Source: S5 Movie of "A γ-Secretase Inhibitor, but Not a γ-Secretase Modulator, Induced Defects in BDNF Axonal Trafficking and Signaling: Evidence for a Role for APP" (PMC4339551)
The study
The authors treat cultured embryonic rat cortical and hippocampal neurons with a γ-secretase inhibitor (BMS-299897) or a modulator (sGSM41), and examine BDNF transport and signalling, organelles and neuron shape. They also use siRNA against the amyloid precursor protein (APP) to test whether APP is involved.

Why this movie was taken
It belongs to the APP knockdown experiment and is the inhibitor plus control (non-targeting) siRNA condition. Hippocampal neurons in a microfluidic chamber were transfected with siRNA for 72 h, then given BMS-299897 (1 µM) for 24 h. BDNF tagged with quantum dots (QD655; bright spots on black) was added to the distal axon chamber for 2 h. The single panel shows part of the microgroove area containing axons; the axons themselves are not labelled. Right is retrograde, towards the cell body; left is anterograde. 100x objective, 1 frame per s, printed clock 0 to 119 s. Scale bar 5 µm (printed "5 uM").

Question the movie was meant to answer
How do the BDNF spots behave in axons under this treatment: do they move, in which direction and how fast?

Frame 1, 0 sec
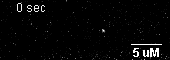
Hippocampal axons run through these microgrooves, linking cell bodies on one side to the distal axon chamber where BDNF-QD655 was added. BDNF normally binds TrkB (and p75NTR) on the distal axon and is endocytosed. Cytoplasmic dynein then hauls the resulting signalling endosome along microtubules, whose plus ends point away from the soma. In other neurons such endosomes travel at roughly 1 µm/s, with pauses and short reversals when kinesins or tethers compete with dynein. Because BDNF entered only distally, a spot within the grooves has most likely already been carried here inside an axon.

Here γ-secretase has been blocked for 24 h, which should leave uncleaved C-terminal fragments of APP and other substrates in membranes. The control siRNA should leave APP expression intact, so this is the reference for asking whether removing APP changes the inhibitor's effect on transport.

At the start, the axons in view hold one clear BDNF carrier, a compact spot well under 1 µm across and probably an endosome with one or a few quantum dots. The faint single-pixel specks are most likely camera noise, not cargo. One frame cannot show whether the carrier is moving, paused or stuck at the membrane.

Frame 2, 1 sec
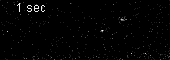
The first BDNF carrier is essentially holding its position. It sits about 0.2 µm toward the distal side of where it was, roughly one camera pixel, so this cannot be told apart from localisation error or jiggling on a tether. A dynein-driven run at about 1 µm/s would have carried it several times farther, so it is probably paused, though one second says little about how long.

A second BDNF signal now appears about 3 µm toward the soma and nearly 2 µm to the side, probably in a neighbouring axon. It cannot be the first carrier, which is still visible, and entering from the edge of the field would require more than 7 µm in one second. More likely its quantum dot blinked on, or the endosome came into focus. Its dim signal is drawn out over about 1 µm along the groove axis, which could be motion during the exposure, but its direction is still unknown.

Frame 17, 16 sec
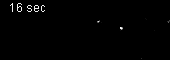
The lower BDNF carrier has left its pause and is moving toward the soma, probably because dynein has gained the upper hand over a tether or opposing kinesin. It stayed near its starting place for about 8 s, apart from a forward shift of roughly 0.5 µm at 5–6 s that was undone by 8 s, then advanced about 3 µm by 16 s. That averages about 0.4 µm/s, slow for a dynein run, so short stops may be hidden within it. It cannot be made out at 14 and 15 s, probably because its quantum dot blinked.

The carrier in the neighbouring axon is more mobile. Its faint signal swings about 2 µm somaward by 3 s and is back by 4 s, then moves nearly 4 µm distally between 9 and 16 s in uneven steps, including about 1.6 µm from 14 to 16 s. The positions lie along one slanted line and only one spot shows at a time, which favours a single cargo. Kinesin could drive the distal legs, but steps this irregular could also be one-dimensional diffusion along the axon. A third signal at the soma-side edge has no readable direction yet.

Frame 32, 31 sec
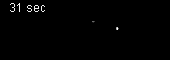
The carrier in the neighbouring axon makes the fastest excursion so far and then gives it all back. From 16 to 20 s it moves more than 6 µm toward the soma, about 1.7 µm/s, with spots at intermediate positions along the same slanted path, as a dynein run would give. By 23 s it is over 5 µm back toward the distal axon, swings nearly 3 µm somaward by 25 s, then returns more than 4 µm distally by 31 s. The filled-in path favours one shuttling cargo over two blinking ones.

The lower carrier is also pulled both ways. Between 16 and 18 s it reverses by about 1.6 µm, erasing half its advance at 0.8 µm/s, which fits kinesin, though elastic recoil of a tether is possible. It creeps back somaward at about 0.3 µm/s, stalls near its earlier forward point from 24 to 26 s, and slips distally again, ending about 0.7 µm behind where it was at 16 s. Dynein and kinesin probably alternate on these endosomes, but two carriers cannot show that γ-secretase inhibition causes this. The soma-side edge signal wanders by 1–1.5 µm and fades.

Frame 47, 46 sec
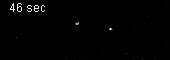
The carrier in the neighbouring axon keeps shuttling over micrometres. Between 31 and 36 s it moved nearly 5 µm distally at about 1 µm/s, a directed run that fits kinesin. It then came back nearly 2 µm somaward by 40 s, slipped about 3 µm distally by 44 s, and swung roughly 3 µm back toward the soma in 2 s, probably under dynein. Its positions continue along the one slanted path, as expected of a single bidirectional endosome.

The lower carrier behaves differently: it jiggled in place until 41 s, then crept under 1 µm distally by 46 s, too slow for an uninterrupted motor run and probably tethered or in a near-balanced tug-of-war. So fast movement is still possible in these inhibitor-treated axons, but neither cargo makes sustained net progress toward the cell body. A signal at the soma-side edge at 44 s is gone by 46 s, without a readable direction.

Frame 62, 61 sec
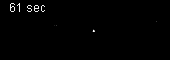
All three BDNF carriers now end nearer the distal axon, so kinesin-driven transport is probably prevailing over dynein for the moment. The lower carrier moves nearly 3 µm distally with no visible reversal. It advances at roughly 0.4 µm/s from 46 to 48 s and again from 54 to 57 s, and slows between and after. This weakens my earlier suggestion of a fixed tether and fits better a working motor slowed by drag or an opposing motor.

The neighbouring axon's carrier keeps shuttling: over 2 µm distally by 48 s, most of that back by 51 s, about 3 µm distally by 52 s, then a somaward hop of under 2 µm at 57 s that is more than undone by 58 s, before it turns somaward again. At the soma-side edge, a signal now has a readable path, about 2 µm distally between 51 and 61 s with a somaward excursion of about 1 µm from 55 to 58 s, if it is one blinking cargo. From 56 to 58 s it moves opposite to the other two, which rules out stage drift as the common cause. None is making net progress toward the cell body here.

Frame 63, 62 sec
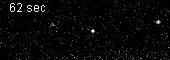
The BDNF carriers barely move over this second, which is too short to tell a pause from the start of another run. The bright central endosome sits about 0.2 µm farther toward the distal axon, roughly one camera pixel, so its motors and any tether are close to balanced or its shift is just jiggle. The faint most distal signal and the one near the soma-side edge each appear displaced by about 0.4 µm, distally and somaward respectively. Both were only dim specks at 61 s, so neither shift is reliable evidence of a kinesin or dynein step.

The soma-side signal now resolves into a compact spot, which strengthens the case that it is real BDNF cargo. Its brightening should not be read as BDNF arriving, because background noise rises across the whole field at the same time, pointing to a display or threshold change, perhaps with quantum-dot blinking added. Nothing here changes the picture of bidirectional transport without sustained progress toward the cell body.

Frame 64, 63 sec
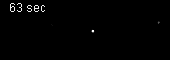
The BDNF carriers make no clear movement over this second, so no motor run by dynein or kinesin is visible. The bright central endosome holds its position to within a camera pixel for a second consecutive second. That fits a brief pause in which its motors are balanced or disengaged, or in which it is held by a tether, but these frames cannot separate those options. The soma-side cargo also stays within about one pixel, so the small somaward shift suggested at 62 s has not grown into a dynein run. The most distal signal is now too faint for its apparent shift of about 0.2 µm to count as transport.

The two outer cargoes dim as the background noise disappears across the field. This supports a display change rather than BDNF arriving at 62 s and leaving now, although quantum-dot blinking may contribute.

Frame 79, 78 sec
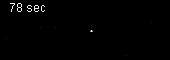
The three BDNF carriers now behave independently. That would fit motor balance being set on each endosome, although they follow separate tracks and may lie in different axons. The bright central one stays within about 0.4 µm for the full 15 s, drifting slightly distally at the end. Its pause is therefore sustained, through tethering or balanced motors.

The soma-side cargo runs about 1.6 µm toward the cell body by 66 s, probably under dynein, then gives that up, moving about 2.5 µm distally by 73 s. That averages 0.3–0.4 µm/s, slow for an unopposed kinesin, but includes one fast step of over 1 µm. It then jiggles in place until 77 s and is a faint trace at 78 s.

The most distal signal shifts about 2.5 µm distally by 66 s, returns more than 3 µm somaward by 73 s with a brief distal dip at 70 s, and is over 3 µm distal again by 77 s, all along its usual path. That is continued shuttling of one dim cargo; its specks at 78 s are unreadable. Somaward runs still start here, but none is sustained.

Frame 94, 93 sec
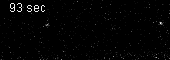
The most distal BDNF carrier makes the longest continuous somaward run so far, but does not keep it. After slipping nearly 3 µm distally between 80 and 82 s, it turns and covers about 7 µm toward the soma by 89 s without a visible reversal, about 1 µm/s overall and 1.5 µm/s from 86 to 88 s. It then gives back over 3 µm by 93 s, so dynein can probably work at full speed in this inhibitor-treated axon; what is missing is persistence.

The bright central endosome rocks within about 1 µm until 90 s, as expected from opposed motors or a loose tether. It then breaks out, moving about 2 µm toward the soma by 92 s, most of it in the last second, so its motors were usable throughout the pause. It is too dim to place at 93 s even though background noise is amplified. Leaving the field would need about 10 µm in a second, so its quantum dot probably blinked off, which favours a cargo carrying one or very few dots, or it left focus.

The intermittent soma-side signal appears about 2 µm somaward between 80 and 88 s, slips nearly 2 µm distally by 92 s, then moves about 1 µm somaward by 93 s, if it is one cargo.

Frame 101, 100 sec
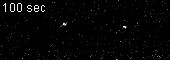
Dynein now appears to prevail on the BDNF carriers, giving the clearest net somaward movement so far. The soma-side cargo advances about 1 µm to the edge of the field by 94 s and is gone at 95 s. It probably left toward the cell body, although blinking is possible.

The bright endosome seen at 95 s lies about 8 µm distal to that cargo, too far for one second of motor transport. It is more likely the central carrier relit: it lies about 1.5 µm ahead of its 92 s place, so its somaward run probably continued in the dark at roughly 0.5 µm/s. It advances a further 1.5 µm by 100 s, at roughly 0.3 µm/s, slow enough to suggest drag, pauses or an opposing motor.

The most distal carrier covers about 3.5 µm somaward by 99 s, fastest at first, though it is faint then, and gives back about 0.7 µm by 100 s. The two remaining cargoes shift almost equally from 95 to 99 s, so drift may contribute, but they move oppositely in the last second. My earlier emphasis on absent net progress is therefore weakened.

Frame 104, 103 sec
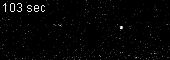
The somaward advance of both remaining BDNF carriers breaks off here, and each slips back toward the distal axon, probably because dynein loses ground to kinesin or a tether recoils. The bright central endosome pauses to 101 s, shifts about 0.5 µm distally by 102 s, then holds to within a pixel, giving up only about a tenth of the roughly 5 µm it gained since 90 s.

The most distal carrier moves about 2 µm distally by 102 s, nearly all of it in the second half. It then probably turns somaward by about 1 µm, but by 103 s it is dim and drawn out, so that reversal is uncertain. Its path keeps the earlier slant, which supports one shuttling cargo. Both slip distally between 101 and 102 s, but by different distances, so drift alone cannot explain it. It dims while the central one brightens, which suggests blinking or focus changes.

No readable soma-side signal returns, consistent with its exit. The central carrier keeps most of its gain; only the distal one is largely back where it was.

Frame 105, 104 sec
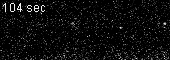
The most distal BDNF carrier probably resumes a fast run toward the soma, with dynein regaining the upper hand after the distal slip. Its faint, drawn-out signal at 103 s is replaced by a dim spot over 2 µm closer to the cell body, with a sideways offset. This supports the reversal I called uncertain, although 2 µm/s or more is at the fast end for dynein and a second blinking cargo could mimic the jump.

The central endosome stays within a camera pixel, so its motors are still balanced, disengaged or held by a tether. Its stillness also rules out field drift as the cause of the distal shift.

A compact BDNF signal reappears just inside the soma-side edge. It may be the earlier cargo returning or relighting, or a different one, so its exit at 95 s is now less certain as lasting delivery toward the soma. Background noise rises too, so changes in brightness do not measure BDNF amount.

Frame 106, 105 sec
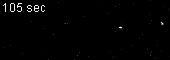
The BDNF cargo at the soma-side edge is now moving away from the cell body, probably because kinesin or a recoiling tether has outpulled dynein. It lies about 0.4 µm farther distally than at 104 s, two to three camera pixels, and stays bright while the background noise vanishes, so it is real cargo. Moving inward from the edge fits the earlier endosome coming back, though a different one is possible; either way, its disappearance at 95 s is weaker evidence of delivery to the soma.

The central endosome holds to within a pixel, as it has since 102 s, so its motors remain balanced or disengaged, or a tether holds it. Its stillness again argues against field drift.

The most distal carrier is reduced to a pair of specks about 1 µm distal to its last position. If these are the cargo, its fast somaward run has already reversed, but the signal is too faint to be sure.

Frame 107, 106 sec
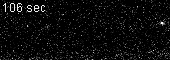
The BDNF endosome near the soma-side edge has stopped its distal slip. Its bright core holds to within about one camera pixel of its 105 s position, so for this second neither kinesin nor dynein is producing net movement. The earlier 0.4 µm shift has therefore not become a sustained distal run, and may have been a short step or recoil on a tether. The dim fringe around the core is too close to the amplified background to count as movement.

The central endosome disappears although the background is brighter. It had been still since 102 s and lay several micrometres from either end of the field, so one second of motor transport could not have carried it out. Its quantum dot probably blinked off, as at 93 s, which again suggests very few dots on this cargo; loss of focus is also possible.

The most distal carrier cannot be identified among the scattered specks, so its suspected reversal remains unconfirmed.

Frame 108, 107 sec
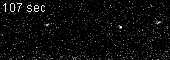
The BDNF endosome near the soma-side edge loses more ground to kinesin or a recoiling tether. Its signal is dimmer and drawn out along the groove, with its brightest part about 0.6 µm farther distally. That makes the standstill at 106 s look like a brief stop within a slow distal slip, although the smeared shape leaves the size of this step uncertain.

The central endosome reappears as a compact spot within the field. Background noise is similarly strong in both frames, so a display change does not explain its return. This supports quantum-dot blinking at 106 s, or a brief loss of focus, and shows that the BDNF cargo had not left.

A distal signal also brightens, where only faint specks lay a second earlier. It is probably the most distal carrier relighting, but because it was unreadable at 106 s, its apparent position says nothing about a motor run and its suspected reversal at 105 s stays unresolved.

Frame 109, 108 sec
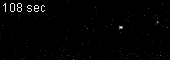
The central BDNF endosome is still paused. It holds within a camera pixel of where it relit at 107 s. Its core saturates the display in both seconds while the background falls, so its bolder look cannot be read as added BDNF, or as a measure of how long its quantum dot was on. Balanced motors, disengaged motors or a tether could each explain the pause.

The soma-side endosome shifts only about 0.2 µm distally, one pixel, so this step means nothing alone. It does extend the slow slip that adds up to roughly 1 µm since 104 s, too slow for an unopposed kinesin and more like drag or opposing dynein.

The distal signal vanishes. It lay about 8 µm from the nearer end of the field, too far for a motor to carry it out in one second, so it probably blinked off or lost focus. The darker display may contribute, although the similarly dim soma-side cargo stays visible. Its direction of travel remains unresolved.

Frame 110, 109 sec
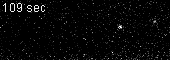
The BDNF endosome near the soma-side edge keeps losing ground toward the distal axon, and this step is large enough to count as movement. Its bright core shifts about 0.5 µm in one second, close to three camera pixels, while the central endosome moves by no more than about one, so field drift cannot account for it. Since 104 s the slip adds up to roughly 1.5 µm, about 0.3 µm/s on average and in uneven steps. That resembles its slow distal leg at 66–73 s, if it is the same cargo, and probably reflects kinesin working against dynein or drag. Elastic recoil of a tether becomes less likely as the slip lengthens, but is not excluded.

The central endosome remains paused, its one-pixel distal shift being no more than jiggle. The most distal carrier cannot be told from the specks of the amplified background, so its direction stays unresolved.

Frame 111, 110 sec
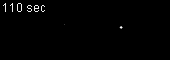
The central BDNF endosome is still paused. It sits about one camera pixel nearer the soma, which undoes the equally small distal shift at 109 s and confirms that both were jiggle, not motor steps. Balanced or disengaged motors, or a tether, remain possible. It stays a bright, compact spot as the amplified background disappears.

The soma-side endosome drops out of view, so its slow distal slip cannot be followed further. It was already dim and lay roughly 2.5 µm inside the field. Leaving in one second would require a sudden fast run against its recent direction, so its quantum dot more likely blinked off or fell below the darker display; this is not evidence of delivery to the soma.

One faint speck survives toward the distal side, close to a dim cluster at 109 s. It may be the most distal carrier, but a single speck cannot establish its identity or direction.

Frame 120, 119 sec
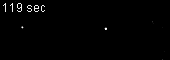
Two of the three BDNF carriers end the movie nearer the distal axon, probably with kinesin prevailing. The central endosome breaks its pause and runs about 3 µm toward the distal axon by 113 s at roughly 1 µm/s, slows by 114 s, then returns about 1 µm somaward in two small advances. A directed run of this speed and length makes a fixed tether unlikely and shows that its motors were still usable.

The most distal carrier, if the intermittent signal is one cargo, ends over 6 µm distal, but not in one run: it reaches about 5 µm by 116 s, steps back nearly 2 µm somaward at 117 s, then relights over 3 µm farther distally by 119 s. Its position at 114 s is unreadable. These steps change sign too often to separate alternating motors from diffusion along the axon.

The soma-side cargo relights at 111 s over 1 µm somaward of where it was lost, slips back by 112 s, and moves over 1 µm somaward by 114 s while the central one goes distally, so drift cannot explain both. Its later distal shift is too faint to trust.

BDNF cargoes here thus reach motor speed but keep reversing; attributing that to γ-secretase inhibition needs comparison with untreated axons.

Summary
BDNF taken up at distal axon tips is normally carried in signalling endosomes, dynein pulling toward the soma and kinesin opposing it. In these inhibitor-treated, control-siRNA axons, about three blinking BDNF-QD cargoes moved but kept reversing. The central carrier waited about 8 s, advanced about 3 µm somaward by 16 s, then lost about 1.6 µm by 18 s. It regained that ground by 24 s, drifted nearly 5 µm distally by 61 s, paused, then advanced about 5 µm somaward from 90 to 100 s. After another pause it ran about 3 µm distally by 113 s, ending only about 0.4 µm somaward of its start. The neighbouring carrier, which became the most distal one, shuttled throughout: over 6 µm somaward at 16–20 s, nearly 5 µm distally at 31–36 s, about 7 µm somaward at 82–89 s. It finished some 16 µm distal of where it first appeared, if it is one cargo. The soma-side cargo wandered within about 3 µm of the field edge, reached it at 94 s, and a cargo reappeared there at 104 s, slipping distally by 109 s.

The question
The movie answers it partly. The spots do move, in both directions, with pauses of up to about 20 s (58–80 s). Fast bursts reach about 1–1.5 µm/s distally (31–36 s, 110–113 s) and 1–1.7 µm/s somaward (16–20 s, 82–89 s). Slower legs average 0.3–0.4 µm/s (8–16 s, 95–100 s, 104–109 s). No carrier followed through the movie makes sustained progress toward the cell body; one possible exit, at 95 s, is doubtful. In the vehicle companion movie, by contrast, spots cross 20–30 µm somaward at about 0.7–0.8 µm/s, and BDNF-QDs in untreated sensory axons seldom reverse (PMC9008462). The inhibitor companion without siRNA also has stationary and back-and-forth spots; the inhibitor plus APP siRNA movie has shuttling spots but also one somaward run of about 10 µm. Single movies with a few cargoes each cannot show that the inhibitor causes the reversals, or whether APP is involved. Identity across dark spells is inferred.

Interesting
1. Runs reach motor speed but end quickly. Motor coordination, or attachment to the cargo, may be impaired while force generation is spared. Purified dynein and kinesin on vesicles can reverse without regulators (PMC10662051), so a changed motor number might suffice. I am fairly sure of the behaviour, unsure of the cause. Run length and reversal rate could be compared with vehicle, then after altering adaptors such as JIP1 or huntingtin.

2. The carriers may not all move the same way. The central one tends to keep its direction from one second to the next, as motors would give; the two dimmer ones do not, and could partly be diffusing. Back-and-forth, diffusion-like BDNF-QD motion is common near axon tips in sensory neurons but rare in microchannels (PMC9008462). Some cargo here might therefore be at the surface, or not firmly coupled to dynein. Confidence is low to moderate. Surface quenching, faster imaging and a dynein blocker would separate these.

3. Internalised BDNF probably travels several micrometres back distally (about 7 µm at 100–119 s). It could be recycled, or simply shuttle. Confidence is low because the signal is intermittent. Dual-colour imaging with Rab7 or Rab11 and brighter non-blinking labels could test this.

